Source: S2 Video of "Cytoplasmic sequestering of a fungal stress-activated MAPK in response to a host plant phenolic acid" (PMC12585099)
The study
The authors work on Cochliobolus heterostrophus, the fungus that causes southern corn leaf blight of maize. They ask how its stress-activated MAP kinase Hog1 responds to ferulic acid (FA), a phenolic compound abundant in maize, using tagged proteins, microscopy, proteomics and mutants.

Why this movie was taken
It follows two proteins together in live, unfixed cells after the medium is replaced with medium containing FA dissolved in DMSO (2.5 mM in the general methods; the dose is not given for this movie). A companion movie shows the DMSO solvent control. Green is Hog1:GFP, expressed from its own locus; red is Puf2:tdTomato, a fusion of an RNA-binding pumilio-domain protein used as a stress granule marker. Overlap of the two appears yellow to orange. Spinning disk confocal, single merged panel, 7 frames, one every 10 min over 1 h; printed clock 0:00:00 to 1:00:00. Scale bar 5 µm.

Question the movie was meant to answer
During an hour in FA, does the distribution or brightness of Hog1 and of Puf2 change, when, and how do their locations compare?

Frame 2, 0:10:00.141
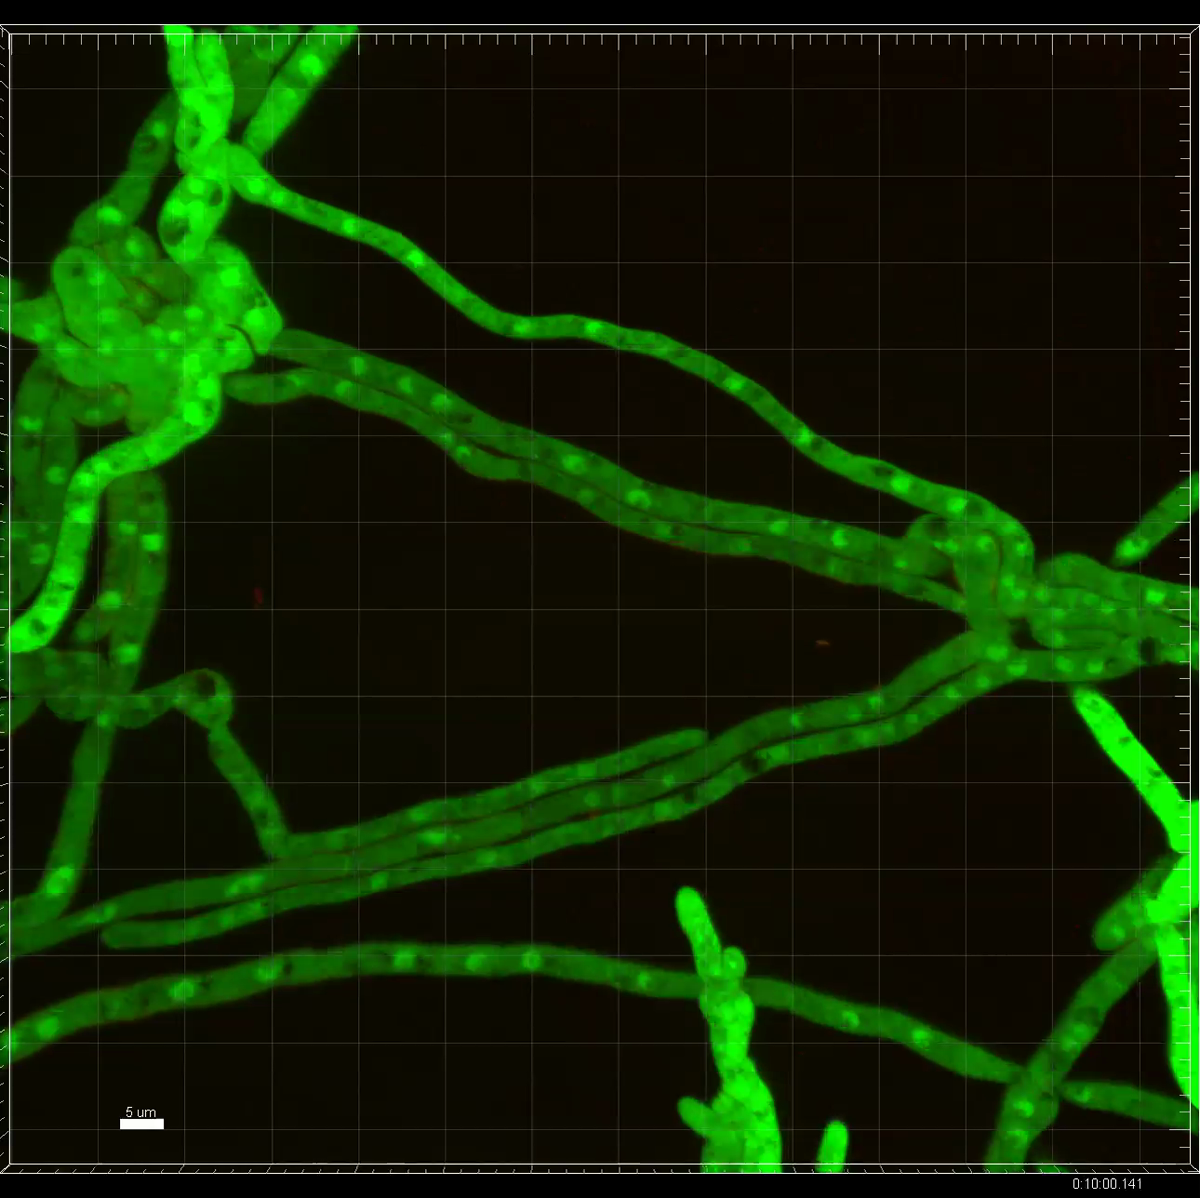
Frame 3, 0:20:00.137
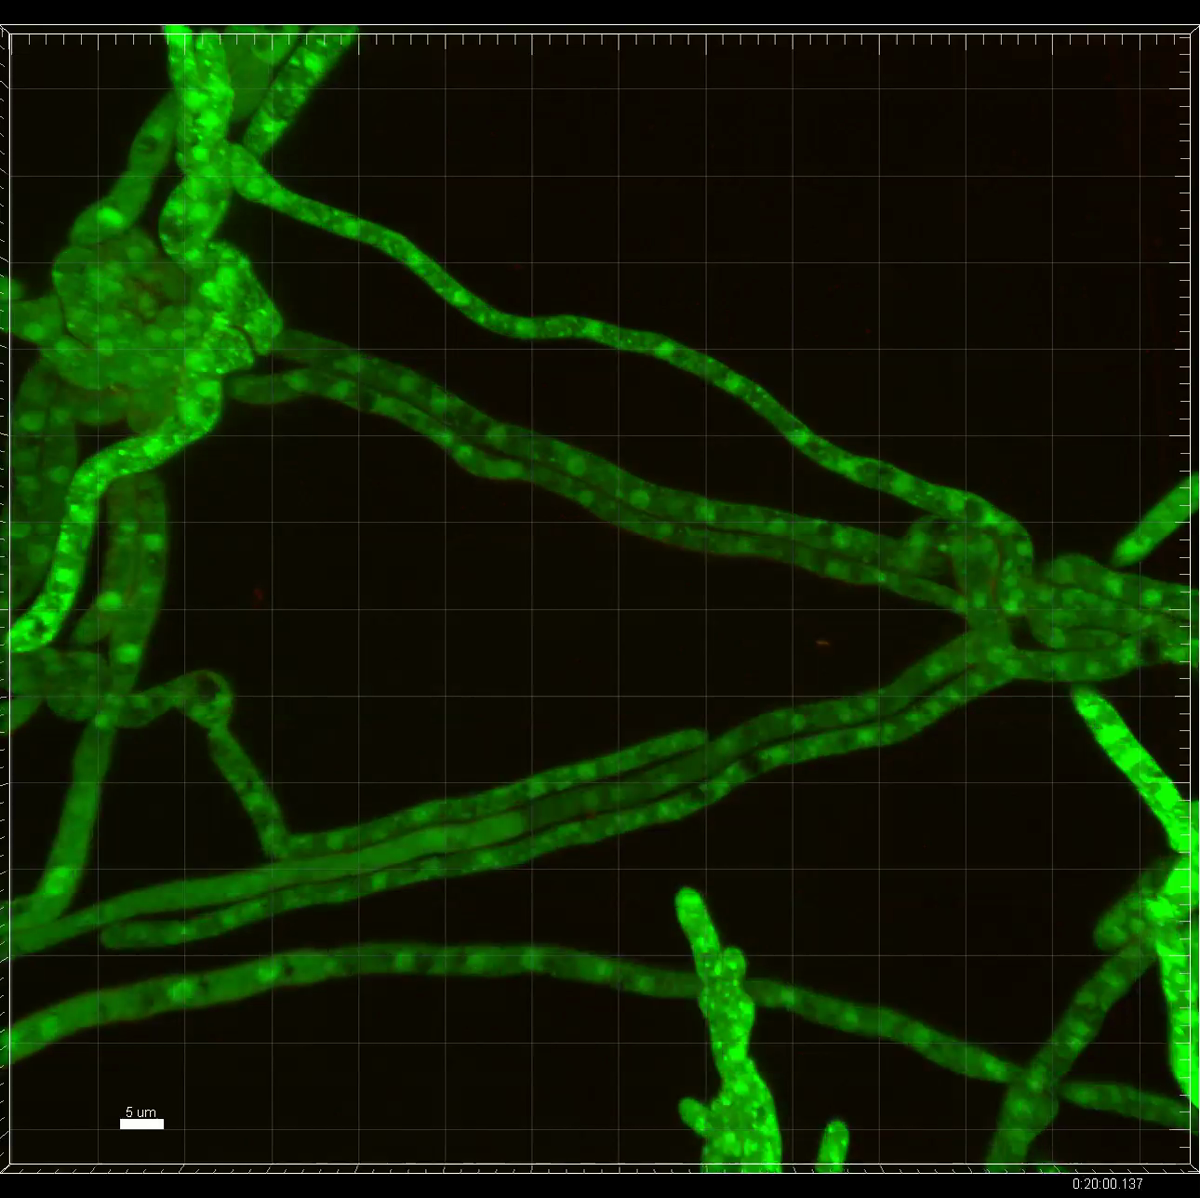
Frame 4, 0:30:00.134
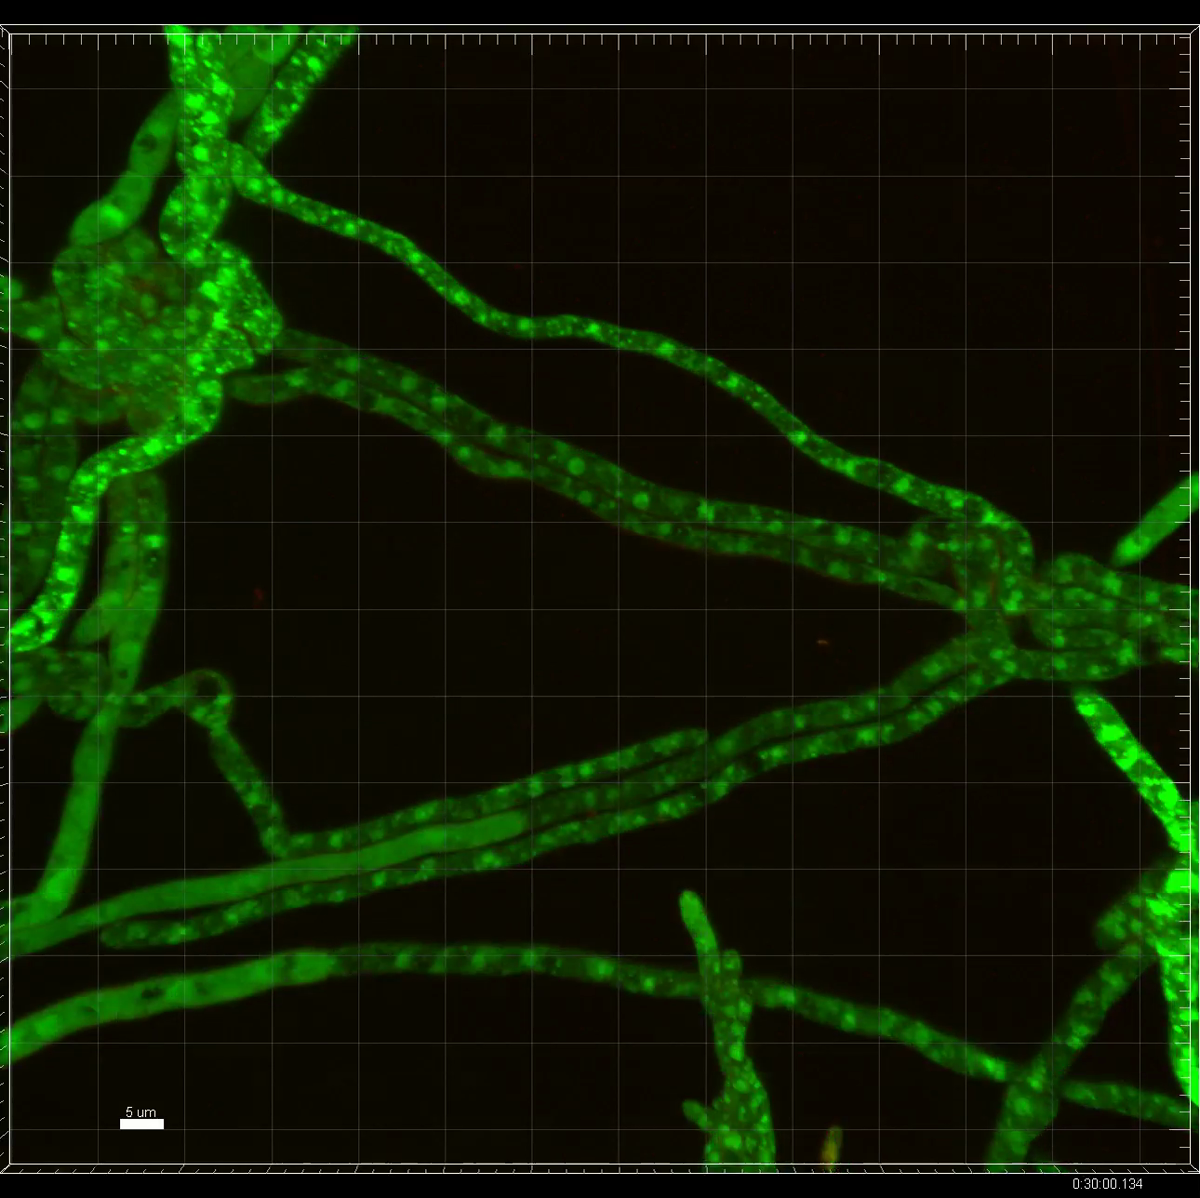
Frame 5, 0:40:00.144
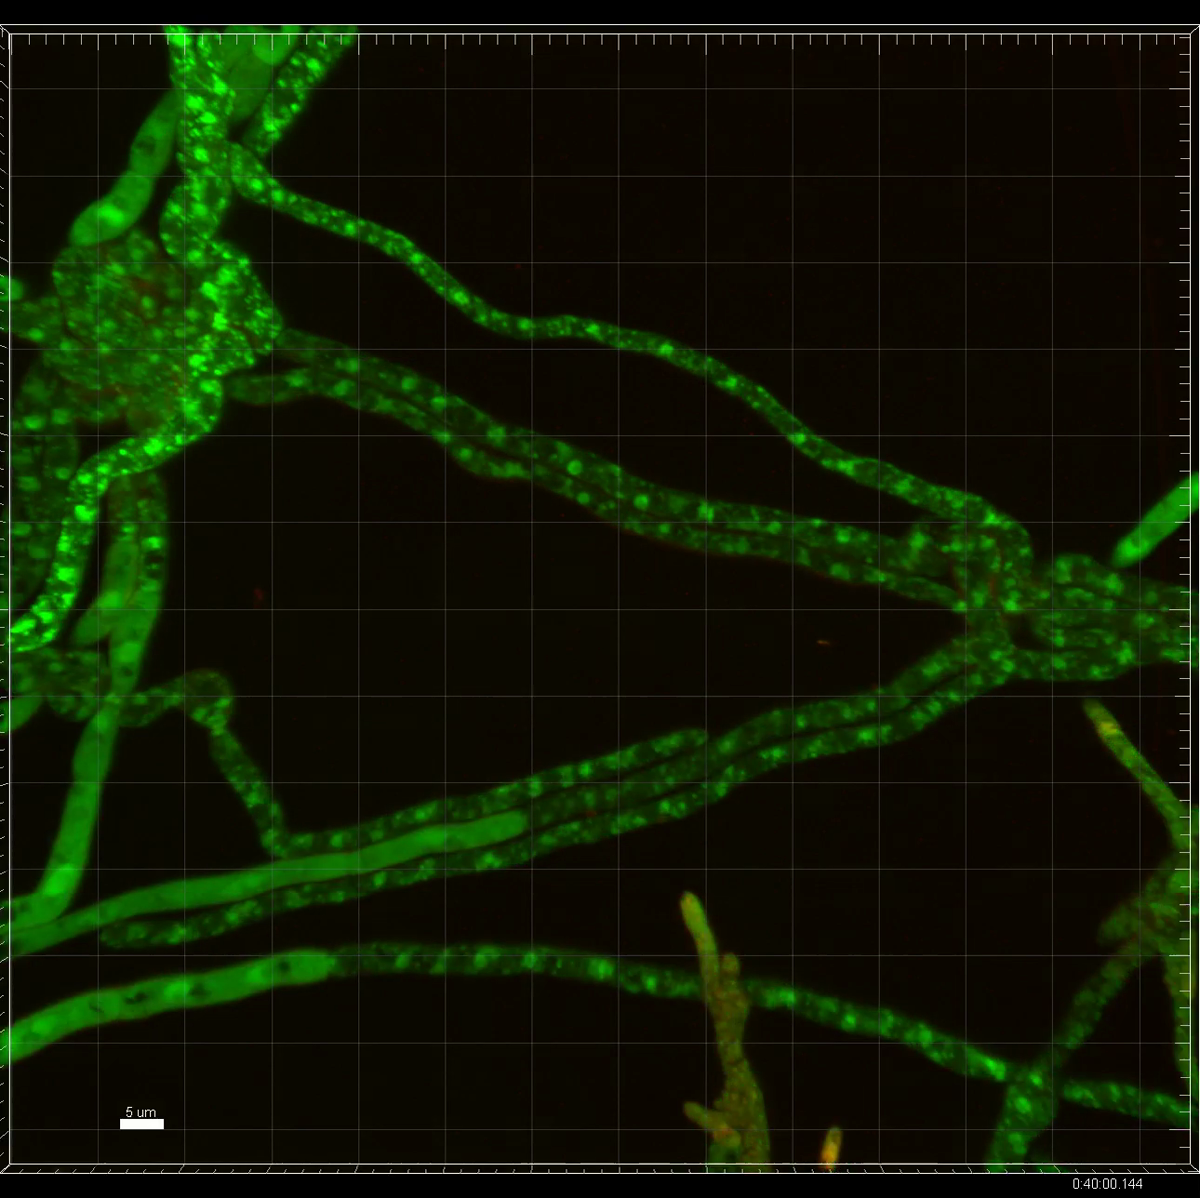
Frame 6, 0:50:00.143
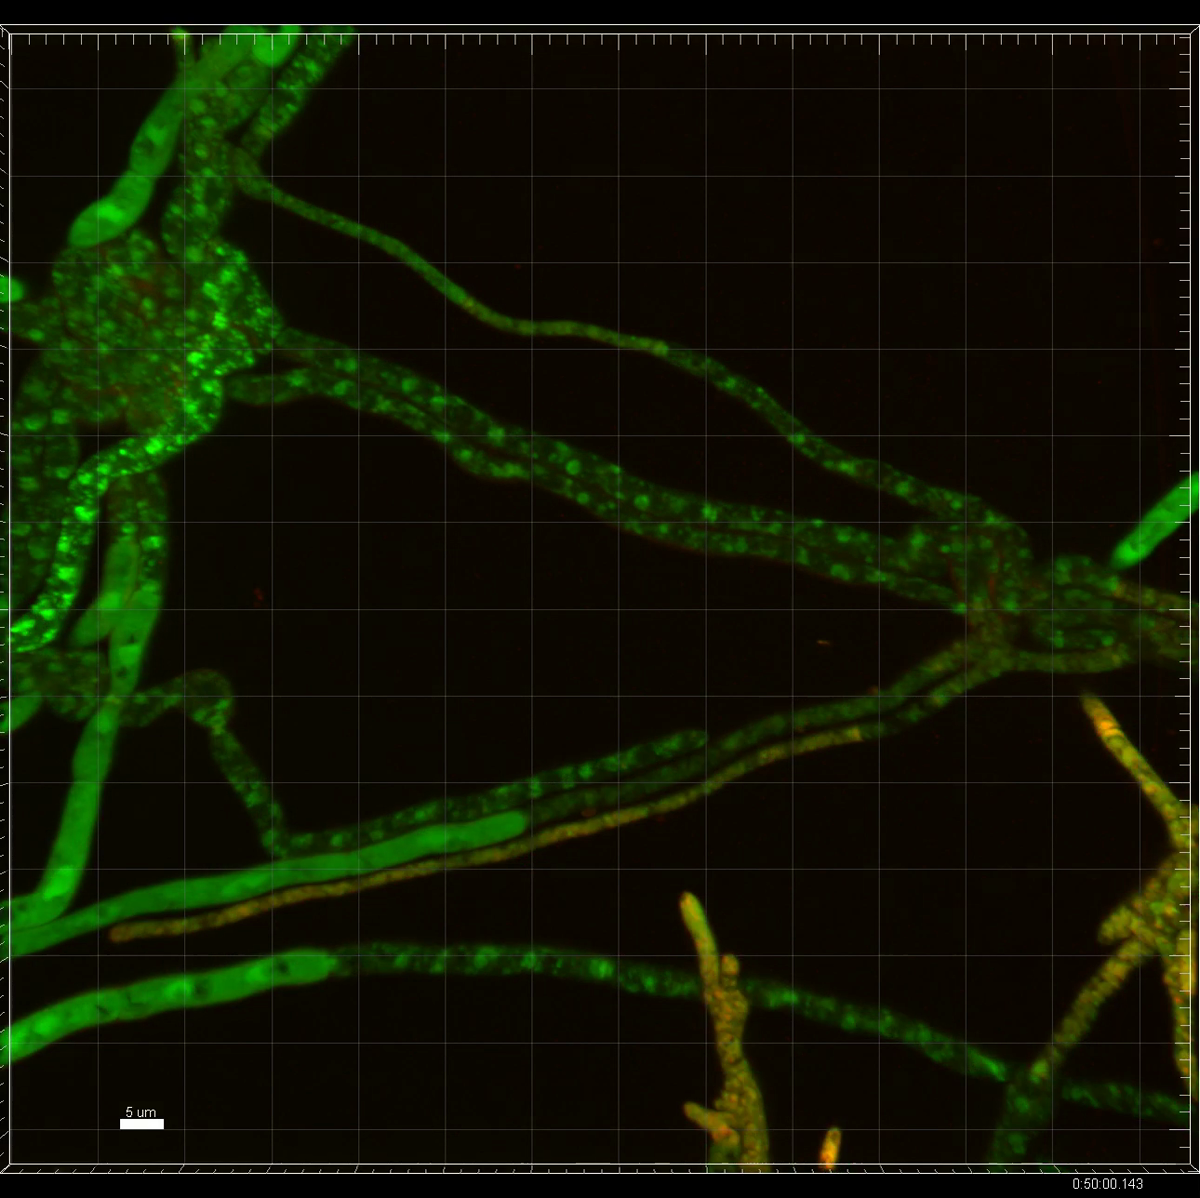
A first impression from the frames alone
Some compartments take a separate course: Hog1:GFP brightens and smooths, never forms foci, and stops at a fixed sharp boundary. Frames: several separate compartments gain Hog1 signal while neighbours dim, granulate or collapse. They keep their width and vacuole-like gaps, and their presumed nuclei lose contrast but do not vanish. The edge in the long lower hypha stays in place from about 20-30 to 60 min, with dimmer, punctate cytoplasm beyond it. Established: filamentous ascomycetes can plug septal pores with Woronin bodies. Inference: compartments sealed early, giving two Hog1 states in one hypha. The bright state could be protection, failed ferulic acid uptake, a higher cytosolic pH that brightens GFP, or another route to death. The background expects one response per culture, so a population average would hide this.

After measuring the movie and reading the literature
Some hyphal compartments stay unclumped in ferulic acid
In one movie of a mould given ferulic acid, a small share of its linked cells kept the stress protein Hog1 evenly spread for the whole hour while the cell across a fixed boundary clumped the protein and faded, a split that the authors already describe at lower doses.

What is missing comes first. No septum stain, Woronin body marker, photobleaching across a boundary, viability dye, washout or replicate FA movie is available, so pore closure, its cause and survival are untested.

During an hour in ferulic acid (FA) most of this colony follows one course: Hog1:GFP becomes granular and dims, and many compartments later narrow and turn orange as Puf2 signal rises. A minority does not: 8 segmented patches, about 12% of hyphal area, are less textured at 60 min than at 0 in 8 of 8, while texture in the rest rises from 0.118 to 0.312. Two hyphae show both courses in one filament, and in 2 of 2 the boundary stays within about 3 px while the green step grows to 6.3-fold (lower hypha) and 4.2-fold (middle hypha, 50 min). A line is already present there at 0-10 min in 1 of 2. The bright end looks convex in both, but measurement supports this only in the lower hypha. The DMSO movie shows no such split.

The first reader was right about the split and too broad about the rest. Only 4 of 8 patches brighten beyond the DMSO range, and brightened tiles are as common in DMSO as in FA. The lower hypha narrows at its boundary. Nuclear contrast falls clearly in the middle hypha and slightly in the lower one. Low Puf2 signal was part of how patches were chosen, though fixed bands in the two main compartments agree.

The best explanation is that fate is set compartment by compartment and that the septal pore is closed by 20-30 min. In Zymoseptoria tritici sealed septa bend under a pressure difference, and ATP loss closes pores (PMC5656841); FA was reported to cause shrinkage, membrane damage and regulated death in this fungus (PMC7910936). Sealing might protect a compartment, or merely follow its neighbour's failure. A compartment-level threshold without sealing is also possible.

The central idea is in the source paper: whole compartments convert to foci while neighbours stay unaffected, with stills at 1.5 mM in S1E Fig. The claim that a single response per culture is assumed therefore does not hold. Left as new are the time course, the low Puf2 signal and the convex boundary. S6B, cropped from this movie, just includes one bright end without comment, and S6C averages fields. Woronin-body-maintained, heat-resistant hyphal subpopulations are known in Aspergillus (PMC6972715).

Photobleaching across such a boundary in a Hex1-marked strain, beside a plugging mutant, would decide it. This is an extension of a published remark, not a new phenomenon.

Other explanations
1. Spared compartments are only late, not protected (0.4; compatible with a closed septum): the movie stops at 60 min. Against: no lasting granulation by 60 min in 8 of 8 patches.
2. They are already dead or permeabilised before foci form (0.1). Against: vacuole-like gaps shift between frames, nuclei persist, and a GFP fusion is retained. No viability test.
3. Compartment-level differences in FA uptake, detoxification or switching threshold, with no pore closure (0.2). This is close to the authors' "concerted transition". Against: the large sustained step at the boundary.
4. Higher cytosolic pH or GFP photophysics behind the brightness (0.3 for brightness alone). Not testable; does not explain absence of foci.
5. Focus, drift, bleaching or rendering (0.02 for the split; about 0.3 for the modest brightening in some patches, given similar DMSO drift). Checks.
6. Two overlapping hyphae rather than one septate hypha (0.04). Against: continuous outline at 0 min.

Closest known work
Nearest: PMC12585099 (source; opened): same organism, protein and treatment; compartment-wise conversion with unaffected neighbours, stated and shown as stills at 1.5 mM. What is left as new: a time course in one movie (split visible by 20 min, held to 60 min in 2 measured hyphae), low Puf2 signal in those compartments, and the convex boundary.
PMC5656841 (opened, passages): Z. tritici; sealed septa protect neighbours and bend under pressure; ATP loss closes pores. Differs: wounding and inhibitors, no Hog1 or phenolic.
PMC6972715 (opened, passages): Aspergillus; septal closure tested under stress, and Woronin-body-maintained hyphal subpopulations, one heat resistant. Differs: hypha level, glaA-driven GFP, heat.
PMC3749109 (opened, passages): A. oryzae AoSO at septal pores and in stress granules in heat. No escape compartments found in passages read.
PMC7910936 (opened, passages): FA causes shrinkage, membrane damage and regulated death in this fungus. No compartment split found in passages read.
PMC8809332, PMC8376064 (search abstracts only): septa needed to survive cell wall or echinocandin stress.
PMC12505964 (search abstract only): FA triggers stress granule marker sequestration in yeast.

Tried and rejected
First alignment of frame 1 had the wrong sign and two masks (bundle_bottom, top_thin) missed their hyphae; alignment was redone in a check and those masks are not used. A check also used the wrong alignment for frame 1, and its steepest-drop search locked onto nuclei; fixed windows replaced it. Its bundle-bottom width merged hyphae and is not used. Brightening as a general feature was rejected: DMSO has more brightened area and as many brightened tiles. Low red in segmented patches was rejected as independent evidence because it was a selection criterion. An earlier draft said only two compartments brighten beyond DMSO and that the dome was measured in both hyphae; the numbers give 4 of 8 patches, and 1 of 2 hyphae.

